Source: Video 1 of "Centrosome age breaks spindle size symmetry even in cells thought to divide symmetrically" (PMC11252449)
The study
The authors use human tissue culture cells to ask whether the age difference between a cell's two centrosomes has any bearing on the size of the two half-spindles and of the two daughter cells.

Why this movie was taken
It is a live recording of an hTert-RPE1 cell (human retinal pigment epithelium) with the normal number of centrioles and no inhibitor, used to measure centrosome positions over time. GFP-centrin1 (green) marks centrioles; mScarlet-cenexin (yellow) is used to tell the old centrosome from the young one; SiR-DNA (blue) marks DNA. Left and right panels show the same cell; on the right the GFP contrast is changed so that cytoplasmic GFP-centrin1 shows the cell outline. Wide-field imaging, 60× objective, 19 z-steps of 0.5 µm, one time point per minute. Printed numbers are minutes relative to anaphase onset (-8 to 4). The file repeats some frames. No scale bar is given.

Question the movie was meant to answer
Where do the two centrosomes lie relative to the chromosomes and to the cell edge as the cell approaches anaphase, and does this change over time?

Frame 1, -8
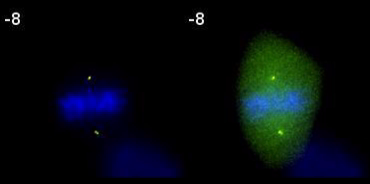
This RPE1 cell has built a bipolar spindle and gathered most of its chromosomes at the equator, eight minutes before anaphase. The SiR-DNA band is still broad and uneven, with a faint wisp toward the upper centrosome, so alignment is probably still being refined. Each pole carries a GFP-centrin1 focus, and the lower one resolves into two dots, as expected for a mother-daughter centriole pair.

The microtubules are unlabelled, so the centrosomes stand in for the spindle poles and the distance from each to the plate approximates half-spindle length. From other work, kinetochore fibres and motors set that length, while astral microtubules pulled by cortical dynein help position the spindle. The centrosomes differ in age because one inherits the older mother centriole, which generally carries more cenexin (ODF2), a protein at the root of the mother centriole's subdistal appendages (PMC7173962). I cannot confidently assign age from this merged image. The experiment asks whether that age difference biases the half-spindles and, through plate position, daughter size.

The lower half-spindle is already a little longer than the upper, by roughly a sixth, while the plate crosses near the middle of the cell. Cytoplasmic GFP-centrin1 shows about 1.4 times as much space between the upper centrosome and its cell end as at the lower side. The blurred DNA nearby is probably a neighbour's interphase nucleus.

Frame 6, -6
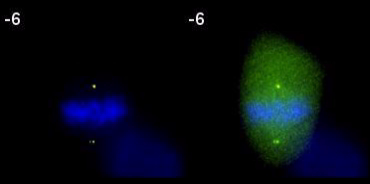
The cell is shifting its whole spindle along its long axis toward the lower end. Both centrosomes and the chromosome plate move together, mostly in the first minute, by about an eighth of a spindle length, while pole-to-pole distance stays nearly constant. The cell outline barely moves, and the neighbour's nucleus advances the opposite way along the cell's flank, so this is not stage drift. The spindle axis also turns by about nine degrees, and the plate tends to swing with it.

Such rigid movement suggests forces on the spindle as a whole, probably cortical dynein pulling more strongly on lower astral microtubules, though this movie shows neither. The lower centrosome now lies much closer to its cell end than the upper one does, and the plate is no longer near mid-cell.

The lower half-spindle stays modestly longer, by a sixth to a fifth, so moving the spindle has not changed the plate's place within it. The upper centrosome's apparently stronger cenexin signal hints that it is the older one, tentatively. The wisp near it has gone, consistent with a straggling chromosome region joining the plate.

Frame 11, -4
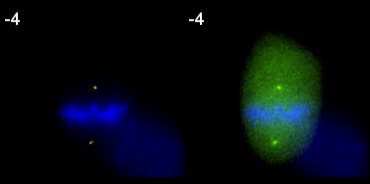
The spindle has largely stopped travelling and is holding its off-centre position in the cell, while the chromosomes move toward the middle of the spindle. Pole-to-pole distance barely changes, but the plate settles toward the lower centrosome, mostly in the last minute. The lower half-spindle is now only about a tenth longer than the upper, against about a fifth at -5. Human cells are known to centre the plate between the poles before anaphase, using the time that the spindle checkpoint provides (PMC4536468), and this shift fits that process.

The SiR-DNA band is also somewhat thinner and brighter at -4. In other human cells, kinetochore motors and microtubule dynamics, including Kif18A, damp chromosome oscillations and tighten the plate; slight plate rotation or a change in focus could contribute here. The lower centrosome remains far closer to its cell end, by nearly threefold.

The lower centriole pair merges, then separates along a tilted line, suggesting that it reorients within its pole. The upper centrosome keeps its stronger apparent cenexin signal, modestly supporting its older identity. The cell stays elongated with little change in outline, so no further rounding is evident in this view. The sister chromatids have not separated.

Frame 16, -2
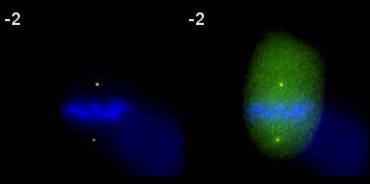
The cell has brought its plate to the middle of the spindle, with the two half-spindles now nearly equal, two minutes before anaphase. The small excess of the lower half-spindle is gone from -3, while pole-to-pole distance changes little. This completes the plate centring that human cells usually achieve before anaphase (PMC4536468). The plate's thickness fluctuates without a lasting change, and no sister chromatids separate. In other cells, this pause lets the last kinetochore attachments silence the spindle checkpoint, so that APC/C can trigger destruction of securin and cyclin B; that chemistry is invisible here.

The centrosomes, plate and cell outline shift together by a small amount, probably by drift of the whole cell or stage rather than renewed cortical pulling. The neighbour's nucleus keeps moving along the flank several times faster, so that nucleus cannot serve as a fixed reference. Relative to its own cell, the spindle has not recentred: the lower centrosome still lies almost three times closer to its cell end than the upper one does. If the plate stays there, the lower daughter would be smaller even though the half-spindles match.

The lower centriole pair again merges into one spot, probably by turning along the viewing axis. Cenexin still appears stronger at the upper pole, supporting its tentative identity as the older centrosome.

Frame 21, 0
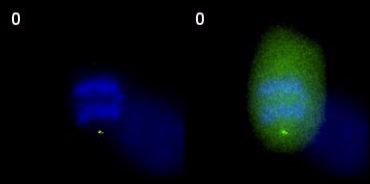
The cell has entered anaphase: between -1 and 0 its single SiR-DNA plate splits into two narrower, parallel chromatid sets. Although unseen here, separase cleavage of cohesin is the known trigger. The lower set now lies clearly closer to its centrosome than the plate did, by about a quarter, consistent with anaphase A, in which shortening kinetochore fibres draw chromatids poleward. DNA still links the sets along one edge, probably trailing or late-separating arms.

At -1 the spindle had already lengthened by about 7%, with the half-spindles still nearly equal. At 0 the upper centrosome is reduced to a barely detectable speck, probably out of focus. If that speck is the pole, the poles have moved about 14% further apart and both chromatid sets lie about equally far from their poles, but this measurement is weak.

The midpoint between the chromatid sets lies somewhat nearer mid-cell than the metaphase plate did, suggesting partial recentring, possibly by cortical pulling. No furrow is visible. The age hint also weakens: at -1 the two poles show similar cenexin signals, so the upper centrosome's older identity remains tentative.

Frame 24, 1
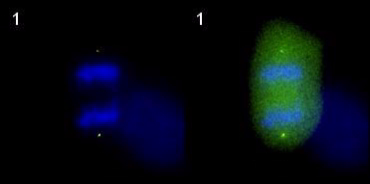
The cell is moving its sister genomes rapidly apart: the distance between the SiR-DNA sets roughly doubles in one minute, and the DNA link along one edge has largely resolved into a faint tail on the lower set. Most of this comes from spindle elongation (anaphase B). The upper centrosome is visible again, and the poles are now about one and a half times their metaphase distance apart, while the lower centrosome also moves nearer its cell end. In other human cells, midzone microtubule sliding and cortical dynein pulling contribute to elongation.

The lower chromatids also lie somewhat closer to their centrosome, supporting a smaller contribution from anaphase A. The upper centrosome's distance to its chromatids is now slightly greater than the lower pole's, although the half-spindles were nearly equal just before anaphase. The tilt of the lower set makes this small difference uncertain.

The chromatid midpoint stays below mid-cell, so recentring has not continued. The cell narrows slightly, without a clear furrow. Centrosome age remains unresolved.

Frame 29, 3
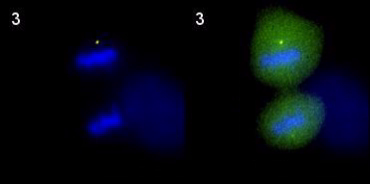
The cell is cleaving into two unequal daughters. A furrow indents both flanks by clock 2 and narrows to a thin cytoplasmic bridge by clock 3. From other work, centralspindlin and Ect2 activate RhoA at the equator, driving actomyosin constriction; none is labelled here. The furrow forms about midway between the SiR-DNA sets, below mid-cell, so the upper daughter has the larger outline. This fits the metaphase prediction that an off-centre spindle gives a smaller lower daughter, though projected area is not volume.

The chromatid gap keeps widening but slows. The upper chromatids close on their centrosome (anaphase A), while cell lengthening suggests continuing anaphase B. The lower set tilts and shortens, probably by rotating or compacting, and keeps its short tail.

The lower centrosome fades to a faint spot, probably out of focus, so comparing half-spindles is unreliable and the stronger upper cenexin cannot settle age. The daughters remain connected; abscission is not seen.

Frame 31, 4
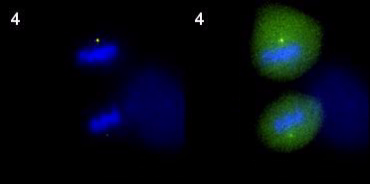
The cell has finished furrow ingression, leaving two rounded, separate-looking daughters. The cytoplasmic GFP-centrin1 bridge seen at clock 3 is gone, but a thin, dim midbody bridge probably remains. In other human cells, ESCRT-III-dependent abscission usually comes much later, so this is not evidence that they have been cut apart.

Separation is slowing. The gap between the SiR-DNA sets widens only slightly, almost entirely because the upper chromatids move closer to their centrosome and away from the cleavage site, while the lower set barely moves. The upper daughter's cleavage-side edge also retracts as the cortex rounds up. Both sets stay compact, and the lower one's tail shortens.

The lower centrosome is faintly visible again, at a distance from its chromatids similar to the upper's, but closer to its outer cell edge. The upper daughter remains clearly larger in outline, the outcome foreshadowed by the off-centre plate. The upper pole's stronger cenexin hints that it is older, but the lower pole is dim overall, so age remains unresolved.

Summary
A dividing cell places its cleavage plane according to where its spindle lies, so spindle position helps set daughter size. At -8 this RPE1 cell already had a bipolar spindle with its chromosomes near mid-cell. By -6 the whole spindle had moved toward the lower cell end at nearly constant length, probably through cortical pulling, and it stayed off-centre through metaphase. Within the spindle, the plate started nearer the upper pole and centred between -5 and -3, as human cells are known to do before anaphase (PMC4536468). Sister chromatids separated between -1 and 0. By 1 the poles were about one and a half times their metaphase distance apart, so spindle elongation contributed strongly to separation; chromatids also approached their centrosomes. A furrow appeared by 2, formed a thin bridge by 3 and finished ingression by 4, leaving a larger upper and a smaller lower daughter, about 1.5 to 1 in outline area. Abscission was not seen. Microtubules, motors and the cleavage machinery were unlabelled, so their roles here are inferred from other cells.

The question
Yes, both relations change over time, and in different ways. The lower centrosome lay about 15-25% farther from the plate than the upper one from -8 to -5 and about 10% farther at -4; from -3 to -1 the two distances matched within a few per cent. Soon after onset, at 1, the upper distance was slightly greater, and distances were similar by 4. Relative to the cell edge, the imbalance was larger and lasted: the upper centrosome's distance was about 1.4 times the lower's at -8, twice by -7 and nearly three times from -4, and still over twice at 1. Frame 0 is weak because the upper centrosome is barely detectable. These are projected distances without scale from one cell. Cenexin looked stronger at the upper pole at most metaphase time points but not clearly at -1, so the upper centrosome is only tentatively the older one, and age effects remain untested.

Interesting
1. The half-spindles became nearly equal before anaphase, yet the daughters were unequal. Whole-spindle displacement therefore seems to outweigh half-spindle asymmetry here. Confidence is moderate; projected outlines are not volumes. Test with 3D measurements in many cells with verified centrosome age.

2. The early shift went toward the end beside a neighbour's nucleus, which was itself travelling steadily along the cell's flank in the opposite direction. Contact with that neighbour, or uneven adhesion, could bias cortical LGN–NuMA–dynein. Confidence is low, because the neighbour's boundary is unseen and the spindle stayed put in its cell while that nucleus moved on. Test by comparing isolated and contacting cells on micropatterns, imaging NuMA and dynein, and depleting LGN.

3. Anaphase partly corrected the offset. Between -4 and 1, the upper centrosome approached its cell end more than the lower did, and the chromatid midpoint moved somewhat closer to mid-cell. Stronger pulling on the distant pole or uneven cortical expansion could do this. Confidence is moderate to low, given the barely visible pole at 0. Test with 3D tracking at faster intervals, dynein perturbation and labelled cortical myosin.

